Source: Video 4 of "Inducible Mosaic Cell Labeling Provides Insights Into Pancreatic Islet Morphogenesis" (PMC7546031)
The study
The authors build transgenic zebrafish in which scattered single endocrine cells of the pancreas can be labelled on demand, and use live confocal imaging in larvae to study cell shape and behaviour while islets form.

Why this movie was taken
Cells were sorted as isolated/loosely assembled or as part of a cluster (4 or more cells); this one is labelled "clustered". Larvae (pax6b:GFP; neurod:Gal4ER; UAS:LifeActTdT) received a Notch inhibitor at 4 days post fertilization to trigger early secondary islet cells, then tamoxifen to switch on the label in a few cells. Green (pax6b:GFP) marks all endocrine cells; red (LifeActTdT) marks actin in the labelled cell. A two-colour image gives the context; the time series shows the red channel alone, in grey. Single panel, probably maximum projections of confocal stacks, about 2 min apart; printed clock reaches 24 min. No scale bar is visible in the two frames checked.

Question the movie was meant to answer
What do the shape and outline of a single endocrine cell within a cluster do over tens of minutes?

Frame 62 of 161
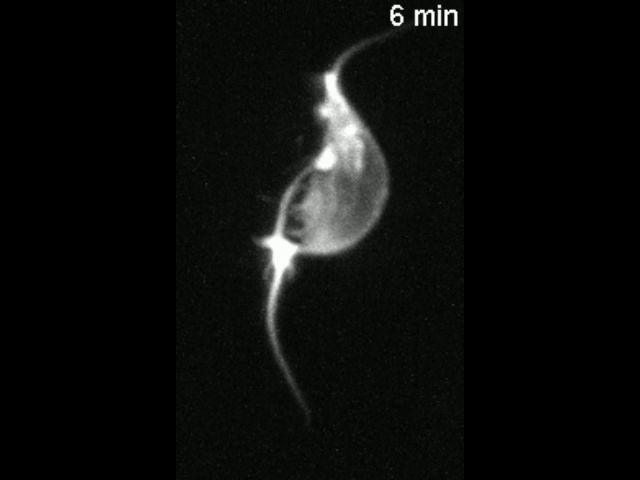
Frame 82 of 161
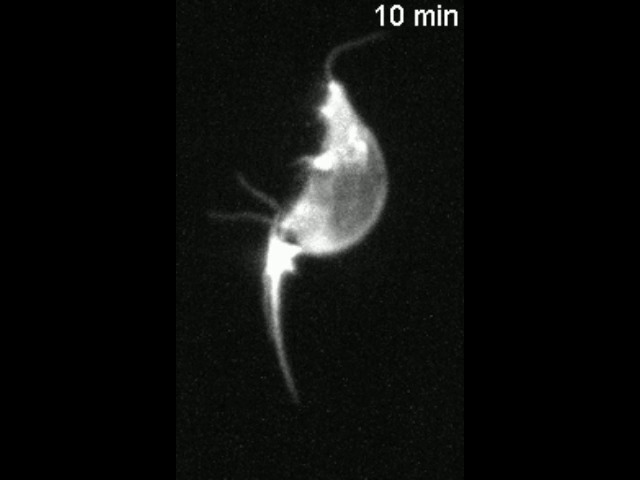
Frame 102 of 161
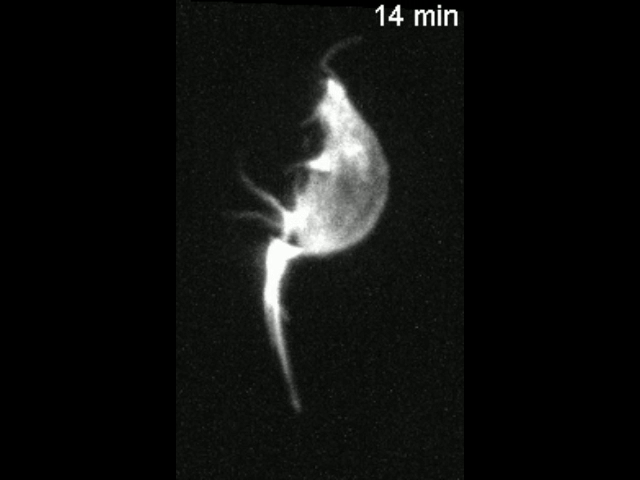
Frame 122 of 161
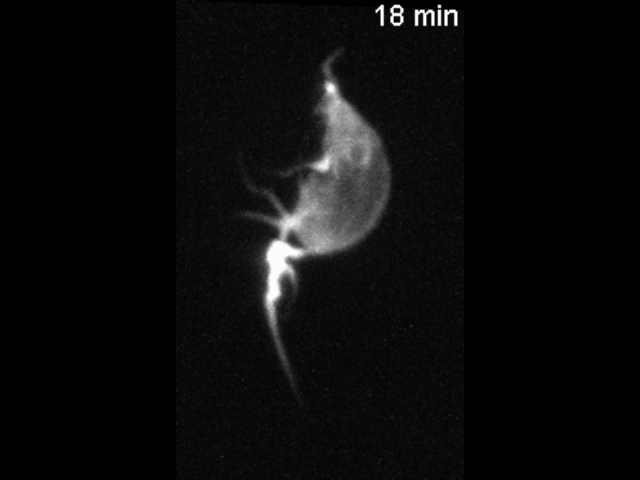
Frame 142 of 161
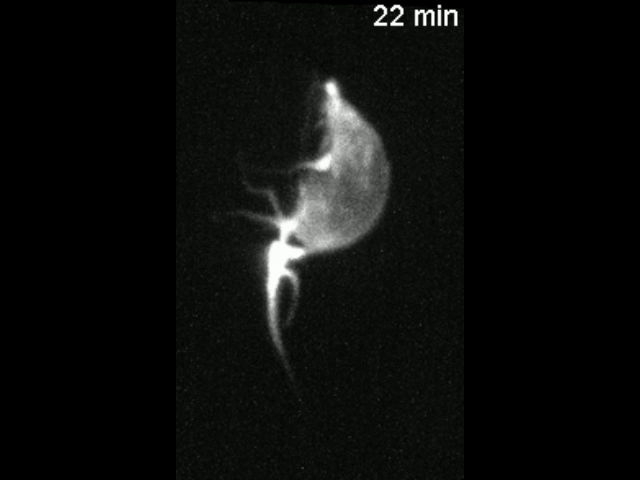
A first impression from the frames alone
Reach shifts from the long axis to the inward-facing flank. Seen: at 0-4 min the reach is mainly axial, with processes at both poles. After 6 min two threads leave the flank beside the hub and a third extends from the spike; all persist to 24 min. The opposite-pole thread is gone by 22 min and the long process draws back. The convex rim stays smooth throughout. The two-colour image puts most GFP-positive neighbours on the concave side. Inference: the cell may be switching from bipolar outward search to neighbour-facing contact, a possible step from assembly to integration. A limited shared actin or membrane supply could also link loss at the poles to gain on the flank.

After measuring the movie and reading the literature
Outward arms shorten as inner threads turn over
In one of two filmed clustered zebrafish islet cells, the long arms pointing out of the cluster shortened over 24 minutes while thin threads lying over neighbours came and went, which looks like ordinary turnover and does not show a switch towards neighbours.

The proposed switch from outward search to neighbour contact is not supported. Three needed tests cannot be run on this file: 3D tracing, following the neighbours in time, and removing them. The tests that could be run went mostly against it.

The labelled cell is a crescent on the rim of a small endocrine cluster. Registering an earlier two-colour still onto the series puts the GFP-positive neighbours on its concave side; flank threads project over them and both polar processes project outside. The film has 13 real time points.

What is seen: length outside the cluster falls from 204-246 px at 0-4 min to 75 px at 24 min, at every threshold and registration tried. The upper thread is gone by 20 min and the lower process draws back about 97 px. Two flank threads are clear from 8 to 24 min, and a third is long from about 18 min. Nothing leaves the convex side in projection.

What speaks against a switch: the flank already carried a loop, a branch, a spur and a faint thread at 0-6 min, and 6 min is a trough in flank length. The later gain depends on threshold. By individual count, 3 of 6 flank protrusions were lost against 1 of 3 outside, so survival was not better beside neighbours. In the only other clustered film, outside arms persist and lengthen. The trend is therefore present in 1 of 2 clustered cells.

A limited shared pool is also not supported: step-to-step changes are not opposed, though 12 steps are few, and total length falls instead of being conserved. Rolling of the cell about its long axis could have brought threads into view as the arch closed; the steady rim does not exclude that.

The reading I keep, at about 70%, is ordinary filopodial turnover with net shortening of outward processes in this one cell. Against it, this total fall is not seen in the other three films; its cause is unknown.

The source prints the same series in Fig. S8D without remarking on direction, and scores filopodia by length change only. Its finding of more stable filopodia in clustered cells is the main support for the rival. The nearest opened paper, from 2018, reports processes moving both towards and away from neighbours. What remains new is a time course in one cell, and a test for the authors' stacks.

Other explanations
1. Neighbour contact stabilises filopodia, a switch from outward search to contact (about 10%). For: 2 of 6 flank protrusions persist from 8 to 24 min over GFP cells; the paper finds more stable filopodia in clustered cells. Against: 3 of 6 flank protrusions lost versus 1 of 3 outside; Video 5 keeps outside arms; contact unresolved.
2. Tilt or rolling of the cell, or a changed z-range, brings threads into view (about 15%). For: two threads become clear within one 2-min step while the arch closes onto the body, and the left body edge moves 281 to 263 px at y=200 between 2 and 8 min. Against: the convex rim moves by at most 8 px at any of four heights over the movie, a faint thread is already visible at 4-6 min. A roll about the long axis would barely move the rim, so this is not excluded without the stacks.
3. Shared actin or membrane pool (about 3%). For: levels of inside and outside length are negatively related (rho -0.19 to -0.63), but both trend with time. Against: step-to-step changes have rho +0.11 to +0.53, p at least 0.08, 12 steps; total length falls instead of being conserved. Weak test; delay not excluded.
4. Bleaching or display scaling (about 2% as the main cause). Against: faint flank threads stay 17-48 SD above background while the poles shorten, and noise-based and body-relative thresholds agree on the loss. May exaggerate loss at dim tips.

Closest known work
Nearest opened: PMC5818004 (Freudenblum 2018; passages read). Same: induced zebrafish secondary islet cells extend and retract processes both towards and away from neighbours. Differs: membrane-labelled early beta cells; no within-cell timing in the passages read. Left as new: only the 24-min time course of inside versus outside length in 1 cell.
PMC7546031 (source, opened). Same: same cell and movie, dynamic and stable filopodia. Differs: no direction analysis.
PMC6697679 (abstract only). Same: dynamic delta-cell filopodia in islets. Differs: paracrine signalling, not assembly.
PMC7862658 (abstract only). Same: filopodial contacts steer clustered cells. Differs: migrating myotubes.
PMC3049770 (abstract only). Same: filopodial stability, more than number, favours lasting contacts. Differs: neurons.

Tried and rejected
First sector measurement included clock text; redone with text masked. First Video 5 skeleton traced background glow; replaced by a local-contrast threshold that follows the visible arms. The spike intensity box is contaminated by the arch before 10 min and was not used for dating. I first treated neighbour-biased survival as about 20% likely; the individual count lowered it. Not possible here: 3D tracing, GFP over time, neighbour removal.

